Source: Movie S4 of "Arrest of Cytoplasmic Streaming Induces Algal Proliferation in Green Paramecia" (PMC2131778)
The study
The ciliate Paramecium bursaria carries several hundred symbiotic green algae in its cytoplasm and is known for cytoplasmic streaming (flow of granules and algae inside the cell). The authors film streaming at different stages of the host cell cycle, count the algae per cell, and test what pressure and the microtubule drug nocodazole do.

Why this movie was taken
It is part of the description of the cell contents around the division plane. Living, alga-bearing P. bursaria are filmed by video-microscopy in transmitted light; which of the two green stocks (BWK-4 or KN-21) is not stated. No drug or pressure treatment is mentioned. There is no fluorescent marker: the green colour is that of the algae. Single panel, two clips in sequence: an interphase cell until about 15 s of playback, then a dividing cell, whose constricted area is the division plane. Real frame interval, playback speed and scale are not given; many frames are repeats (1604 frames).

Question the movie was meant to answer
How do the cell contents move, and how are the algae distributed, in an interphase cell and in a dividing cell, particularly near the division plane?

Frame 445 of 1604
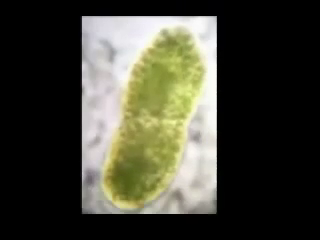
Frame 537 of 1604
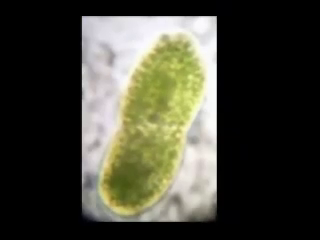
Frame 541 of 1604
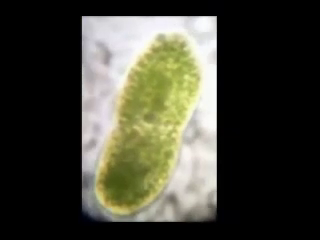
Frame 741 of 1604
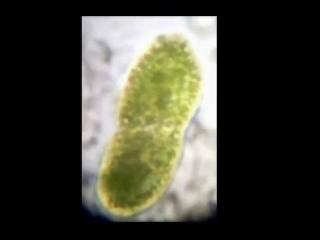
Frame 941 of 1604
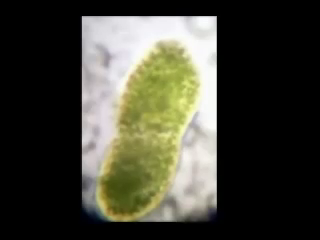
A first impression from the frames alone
No rotational streaming in the dividing cell while the cytoplasmic bridge is still wide open. Seen: the dark mass, subcortical rows and waist granules stay in register with the cortex for over 1100 frames, and nothing rounds a pole or crosses the waist. The interphase cell moved vacuoles by more than half a cell length in about 400 frames. The waist stays about nine-tenths as wide as the halves, so a closing furrow does not explain the stillness. Inference: the driving force or its tracks may be switched off or reorganised early in fission, before any physical barrier forms. Limits: these are two different cells, playback speeds are unknown, and the stop itself was not filmed.

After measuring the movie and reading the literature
Dividing green Paramecium stops stirring with waist open
In both filmed alga-bearing Paramecium cells that had only begun to pinch in two, the contents did not circulate around the cell or within either half although the neck was still about nine-tenths open; the paper already reports this stop, and no movie tests why it happens.

No movie tests why streaming stops: microtubules are not imaged in dividing cells, the stop is not filmed, and the timing of the septum is unknown. What can be judged is whether flow is absent.

In interphase the contents of a green Paramecium circulate as one loop. The first clip of Movie S4 shows a closed circuit once cell motion is removed, in the same direction in 33 of 34 frame pairs. The dividing cell shows no such loop. Tangential flow is near zero for the whole cell and each half, and features along the loop stay in place for over 1100 frames. An injected whole-cell loop at about the interphase rate was recovered in 16 of 16 pairs. The waist stays 0.88-0.92 as wide as the halves.

Movie S1 repeats this: a strong interphase loop, none in a dividing cell with a similar waist. So 2 of 2 alga-bearing dividing cells lack a loop and 2 of 2 untreated interphase cells have one. The alga-free dividing cell in S3 is weaker evidence: no clear loop, but a directional signal about 2 SEM from zero in the whole cell and lower half, and the longer-lag test lacked sensitivity. The nocodazole cell also has no clear loop, with one value at 2 SEM.

Other measurements qualify the reader's wording. The dividing core is not in register throughout; its texture correlation falls to 0.38 by 768 frames. At lag 144 a net drift exceeds its null; the rim shares most of it, but very slow drift remains possible.

The arrest is the source paper's title finding and is in this movie's legend. Fig. 1A shows it with clocks, and Fig. 1B tabulates it from the first constricted stage, n=10. Fig. 2A shows that pressure alone can arrest an interphase cell, and the gap height for S4 is not given.

The authors explain the arrest by a septum at the constriction (Fig. 4). The reader suggests the drive is switched off before any barrier. In favour, neither half circulates in either alga-bearing cell, and the paper says, without data, that arrest lasts about 30 min after division. Against, a bisected single-loop drive might stall, and the pale line is already at the waist when the clip opens, so 'before any physical barrier' is not shown.

I put the arrest at about 97% and loss of drive as a main cause at about 55%. The observation is published; what remains is a measurement and an untested inference.

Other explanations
1. A division septum blocks the loop (the authors' view). For: pale line across the waist in S4, alga-free zone in Fig. 4B-C, particles reported not to cross in S3/Fig. 4A. Against: no loop inside either half in 2 of 2 alga-bearing cells; arrest outlasts division (data not shown). Main cause about 30%.
2. Coverslip pressure. For: pressure arrests interphase cells while contractile vacuoles keep working (Fig. 2A), and the resulting picture is similar; gap height for S4 and S1 is not given. Against: Fig. 1B marks both dividing stages CS '-', and interphase cells filmed in the same movies stream. About 8%.
3. Playback speed: the second clip would need to be about 10 times slower in real time. Against: Fig. 1A clocks, large movement in 20 s in interphase versus almost none in 60 s in division; the S4 interval itself is unknown. About 3%.
4. Flow at another depth: not testable here. About 5%.
5. Ordinary cell-to-cell difference or a pause: 2 of 2 dividing against 2 of 2 interphase in the movies, a small count. About 3%.
Rivals 1-2 concern the cause and 3-5 the reality of arrest, so they are not meant to sum to 100.

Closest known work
Nearest, opened: PMC2131778, same movie and same arrest. What is left as new is only a measurement (no loop in either half at a waist ratio of about 0.9) and the inference against a septum as sole cause. Also opened by keyword: PMC4987690 (same author, flow cytometry; cites the 2007 paper for algal doubling in division; returned passages contain no streaming measurement) and PMC11839807 (live digestive vacuoles carried by streaming; returned passages say nothing on dividing cells). Not opened: PMC11678095 (abstract, symbiont effects on host). Seven searches showed no other paper on streaming in dividing Paramecium. The authors' earlier streaming paper (their ref. 3) was not among the results.

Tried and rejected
Dense optical flow (ILK): outlier pairs dominated the mean maps; replaced by normalised block matching. A first block-matching script returned no output. Contractile-vacuole clock for playback: no reliable period in either clip. Sign-flip null for S4 interphase: observed 0.28 versus null mean 0.243 and maximum 0.52, so the unsigned test did not separate the interphase flow from noise; the trimmed, rim-subtracted signed test did. Lag-144 drift in S4 dividing exceeded its null and is only partly explained by registration. S3 loop test: hand-drawn ellipses, no rim correction, weak signal at lag 24 and insensitive at lag 96. Particle tracking across the S3 waist was not attempted; the no-crossing statement is the paper's.

